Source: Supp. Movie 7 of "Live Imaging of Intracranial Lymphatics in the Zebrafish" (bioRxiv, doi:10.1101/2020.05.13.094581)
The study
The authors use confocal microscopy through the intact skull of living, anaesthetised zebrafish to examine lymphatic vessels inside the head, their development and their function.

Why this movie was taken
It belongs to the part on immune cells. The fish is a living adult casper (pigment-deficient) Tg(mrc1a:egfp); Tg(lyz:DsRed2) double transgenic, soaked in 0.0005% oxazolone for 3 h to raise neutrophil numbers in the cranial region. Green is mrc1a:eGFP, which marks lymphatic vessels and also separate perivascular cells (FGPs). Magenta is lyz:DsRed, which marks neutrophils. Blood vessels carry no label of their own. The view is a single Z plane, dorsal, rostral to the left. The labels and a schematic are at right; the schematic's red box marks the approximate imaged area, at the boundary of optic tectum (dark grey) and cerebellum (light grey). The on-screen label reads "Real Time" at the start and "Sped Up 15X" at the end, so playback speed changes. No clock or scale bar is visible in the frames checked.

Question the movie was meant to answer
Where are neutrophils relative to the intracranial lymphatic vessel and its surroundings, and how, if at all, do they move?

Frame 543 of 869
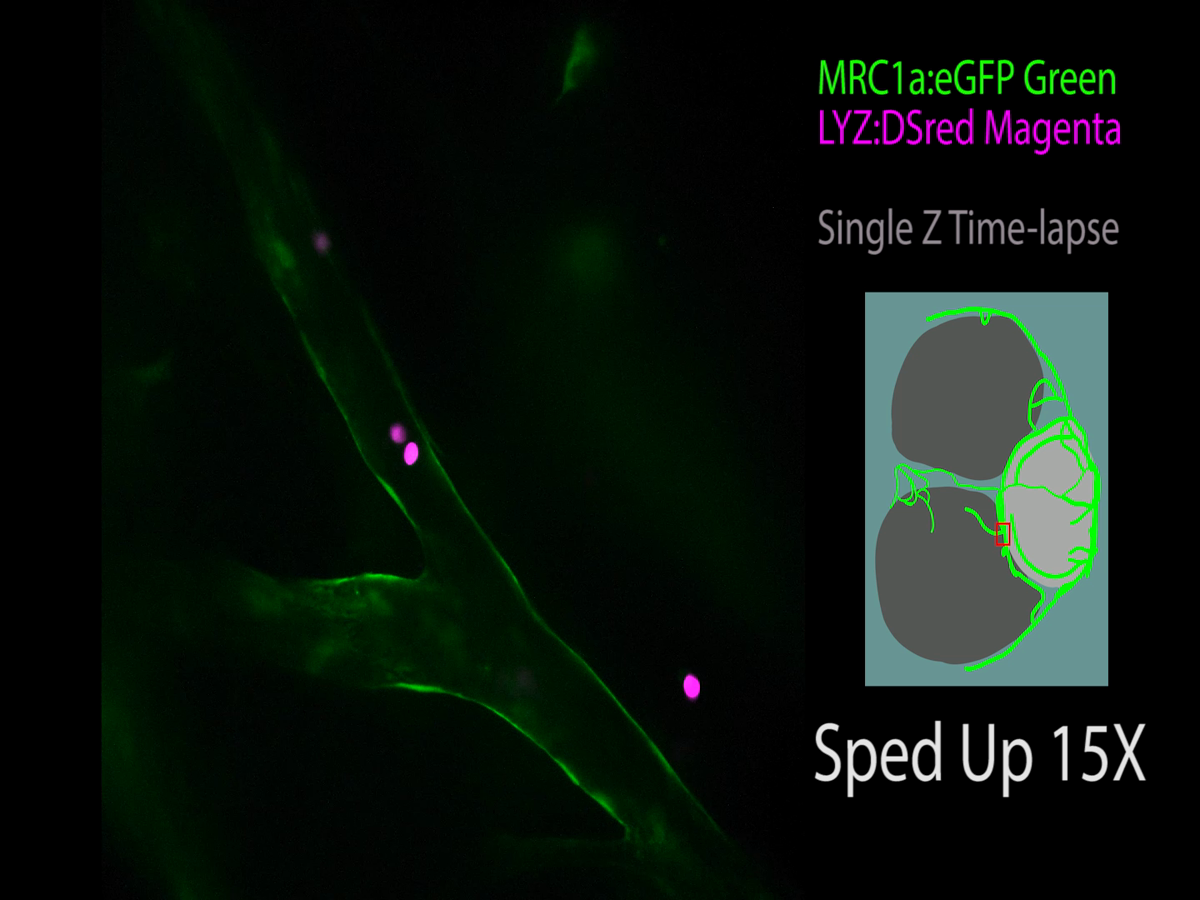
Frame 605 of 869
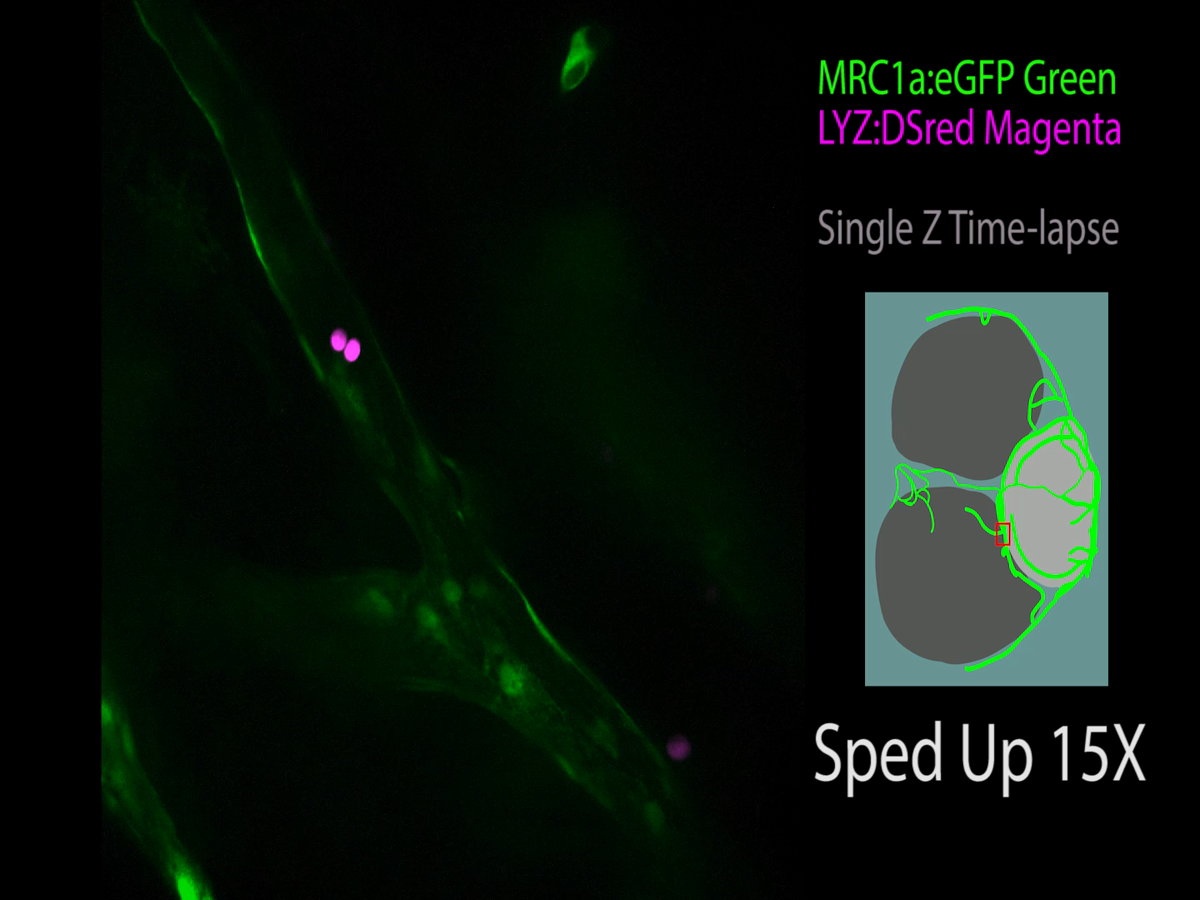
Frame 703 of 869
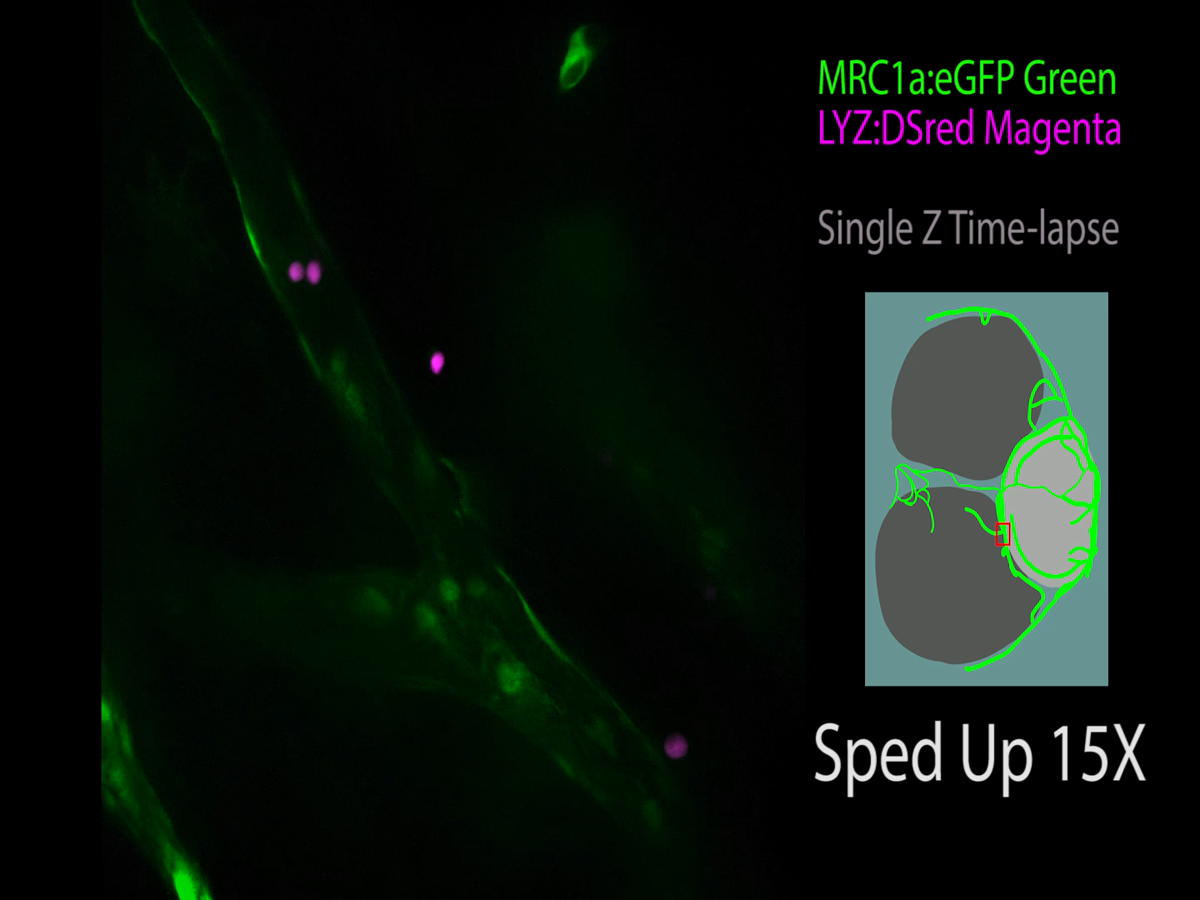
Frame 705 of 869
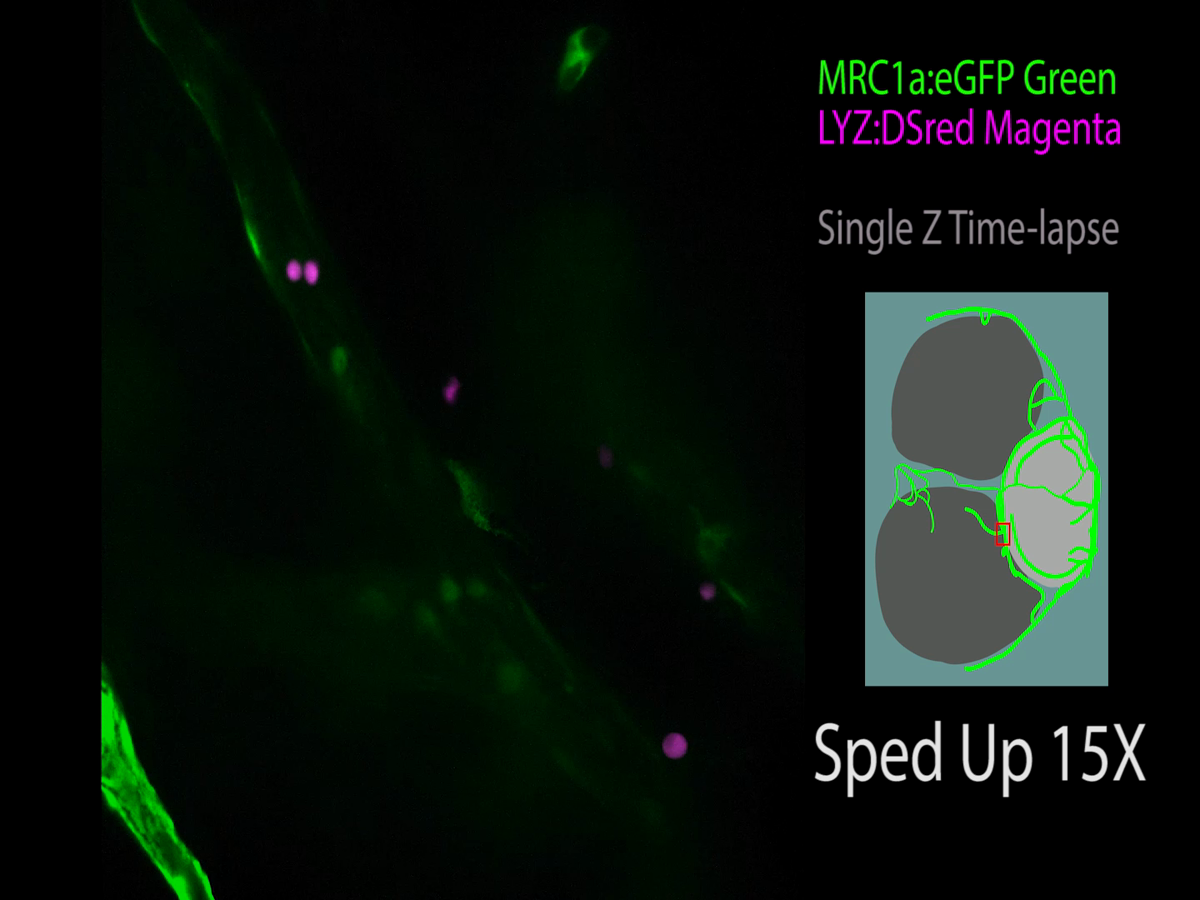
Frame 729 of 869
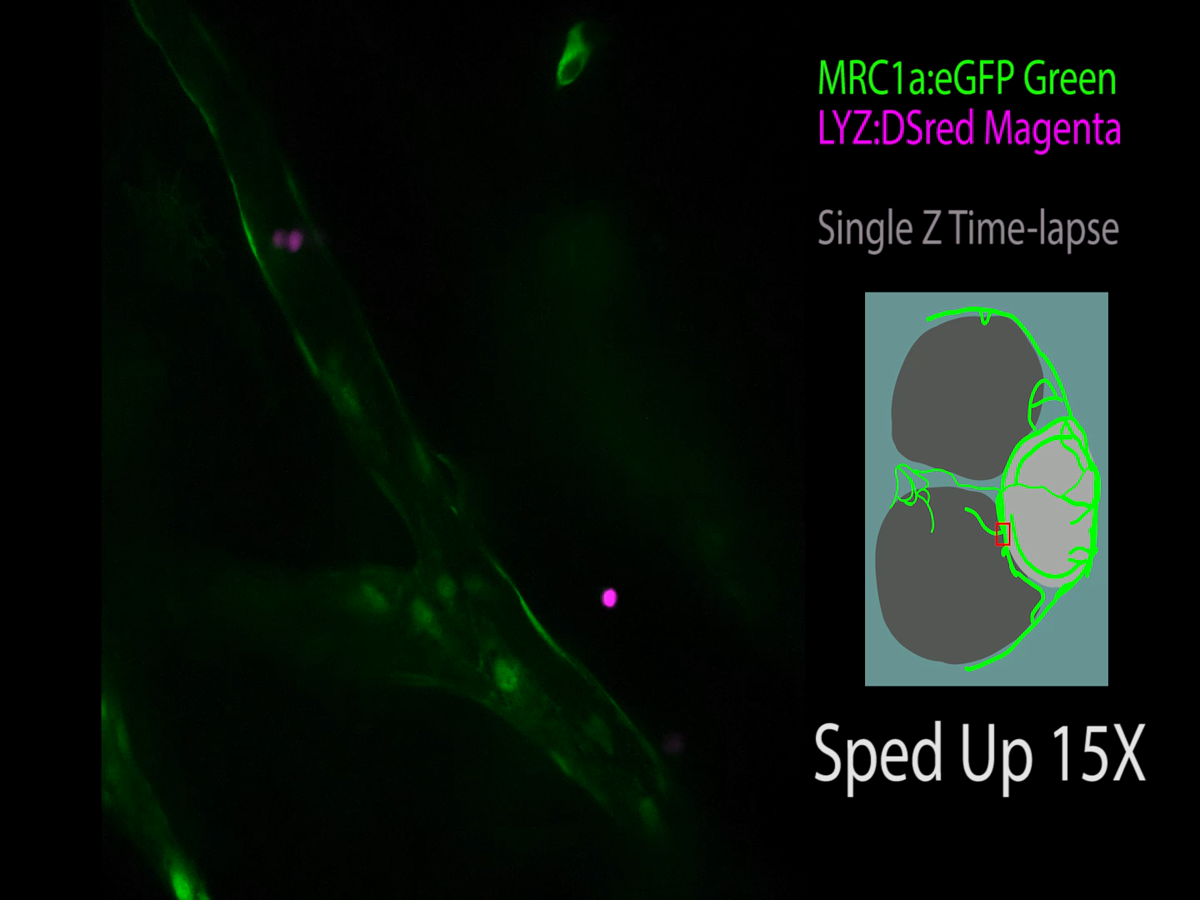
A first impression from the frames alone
The lymphatic pair makes about half a turn, and the trailing cell overtakes the leader. The notes record end-to-end, side-by-side and end-to-end again, but not that the order is exchanged. At 521 to 546 the cell farther from the side-branch wall trails. The line joining the cells keeps turning the same way through 605 and 670, lies across the lumen at about 695 to 720, and by 745 to 794 the former trailing cell leads. If identities are followed correctly, this is a slow tumble in one direction followed by separation. Steady lymph flow with a speed gradient across the lumen predicts this when the overtaken cell is nearer the wall. That would make the pair a natural probe of shear in a brain-associated lymphatic. Brief adhesion, crawling or rolling of the slower cell on endothelium remain possible.

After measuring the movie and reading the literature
Two neutrophils swap places inside a brain-side lymphatic
In one zebrafish, the one pair of neighbouring white blood cells seen drifting inside a lymphatic vessel under the skull slowly turned around each other and exchanged the lead; uneven fluid flow may have turned them, but the movie does not settle the cause.

The cause is not established: the decisive tests (tracer beads, fast volumes) are impossible here, and the one in-plane test went mostly against simple steady shear, with the predicted direction of turning correct in 3 of 9 time windows. What is seen is firm but small: 1 of 1 pair, in one fish, turns and exchanges the lead.

I followed both centroids through every kept frame and inspected the risky stretches frame by frame; the cells never cross or merge. After correcting a 1.33-fold vertical stretch against Fig. 7, the line joining them turns 153 degrees in the image between 517 and 793, or from about 7 to about 141 degrees relative to the vessel. The order reverses near 743-749. The turn is mainly one-way, with small backward turns at 493-509 and 541-571. It creeps at 0.5-0.8 degrees per second through 573-703, nearly stops, then covers about 80 degrees in roughly 20 seconds. The cells stay about one cell width apart for most of this, open to about 16 um, then draw closer again, so the reported separation is temporary.

For shear: in the fast phase the overtaken cell is nearer the wall, and its neighbour nearer the middle is faster, 1.9-2.2 against 1.2-1.5 um/s. The direction and rough size agree, though both come from the same tracks. Against it: in the slow phase the pair lies slightly right of centre and should turn the other way; one cell drifts sideways across the lumen; pair speed changes about six-fold; and in an earlier clip a less central neutrophil passed the same stretch several times faster. One cell is teardrop-shaped for a while, which may mean a tether. Motion near the vessel floor or roof, changing flow, or drag on endothelium could each explain these. Brightness and focus changes favour a depth component.

Crawling is unlikely to drive the motion: 42-270 um/min against 4-6 um/min for neutrophils crawling in mouse lymphatics. So the cells are probably carried by lymph, but the pair is not shown to be a usable shear probe, and published work warns that white cells are large, sparse tracers.

Figure 7B-D shows this pair at 0, 20 and 80 seconds, and the text says only that neutrophils move slowly; the later exchange is not described. Neither other movie opened has a comparable pair. I found no printed report of this event in a lymphatic. What remains new is a single example of ordinary-looking pair turning, with adhesion still possible.

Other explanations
Transient adhesion, tethering or rolling drag on endothelium, alone or with flow: about 30%. For: slow phase, same-sign turn where in-plane shear predicts the opposite, lateral shift of A, teardrop shape of B at about 551-579, and a nearly still neutrophil at the wall near (321,242) at 541-547. Against: neither cell stops, and A advances at 1.2-1.7 um/s while being overtaken. Drag on A would give the same sign as shear in the fast phase, so the movie cannot separate them.

Lumen geometry (bends, narrowing from about 34 to 24 um, bulging nuclei) or flow changing with time: about 10% as main cause, likely to contribute. Not separable without tracers.

Identity swap: about 2%. Continuous frames, small steps and separate outlines speak against it.

Focus or stage artefact: about 2%. Focus jumps are real and change brightness, but stage drift moves both cells equally and the fast turn continues through 739-765 with both cells visible.

Active crawling as the main motor: about 1-3%. Speed is far above reported lymphatic crawling; the mouse comparison is across species.

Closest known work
Nearest opened: PMC8357335 (passages). It measures flow and wall shear in isolated rat lymphatics with microbeads, describes earlier in vivo work using lymphocytes as flow tracers, and warns that large, sparse cells are poor local probes. Same: white cells carried as flow markers. Differs: no pair turning. What is left as new is one recorded example of two neutrophils turning and exchanging order in a brain-associated lymphatic.

PMC11141778 (passages): simulated cells carried and deformed in contracting lymphatics; no pair turning in the passages seen.

PMC5347029 (passages): neutrophils crawl on mouse lymphatic endothelium at 4.3-5.8 um/min; attached and much slower.

PMC6440485 (passages): T cells and dendritic cells arrest and cluster in initial lymphatics, passive transport in collectors; no flow-driven turn.

PMC8393351 (passages): review of neutrophils in lymphatics; nothing comparable in the passages read.

PMC8830520 (not opened; abstract): generalised Jeffery rotation of a flowing cell.

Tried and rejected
Label swap: rejected by tracking and crops. Collapse of the gap to 5 um near 733: fitting artefact. Steady, centred parabolic flow in the image plane as the whole cause: not supported, sign right in 3 of 9 windows. Rank correlation of lateral position with turning rate (-0.37): not used as evidence; frames are not independent and one event dominates. Strictly one-way turning: rejected, small backward turns at 493-509 and 541-571. Steady parting after the swap: rejected. First-clip neutrophil as a same-time flow reference: it is an earlier recording and the track may change cells at the fork and late in the clip, so it only weakly contradicts steady flow. Flow from Movie 3: viewed only; no separate particles that could be followed were apparent. An earlier statement that both cells stay round was wrong: B is pointed at about 551-579.

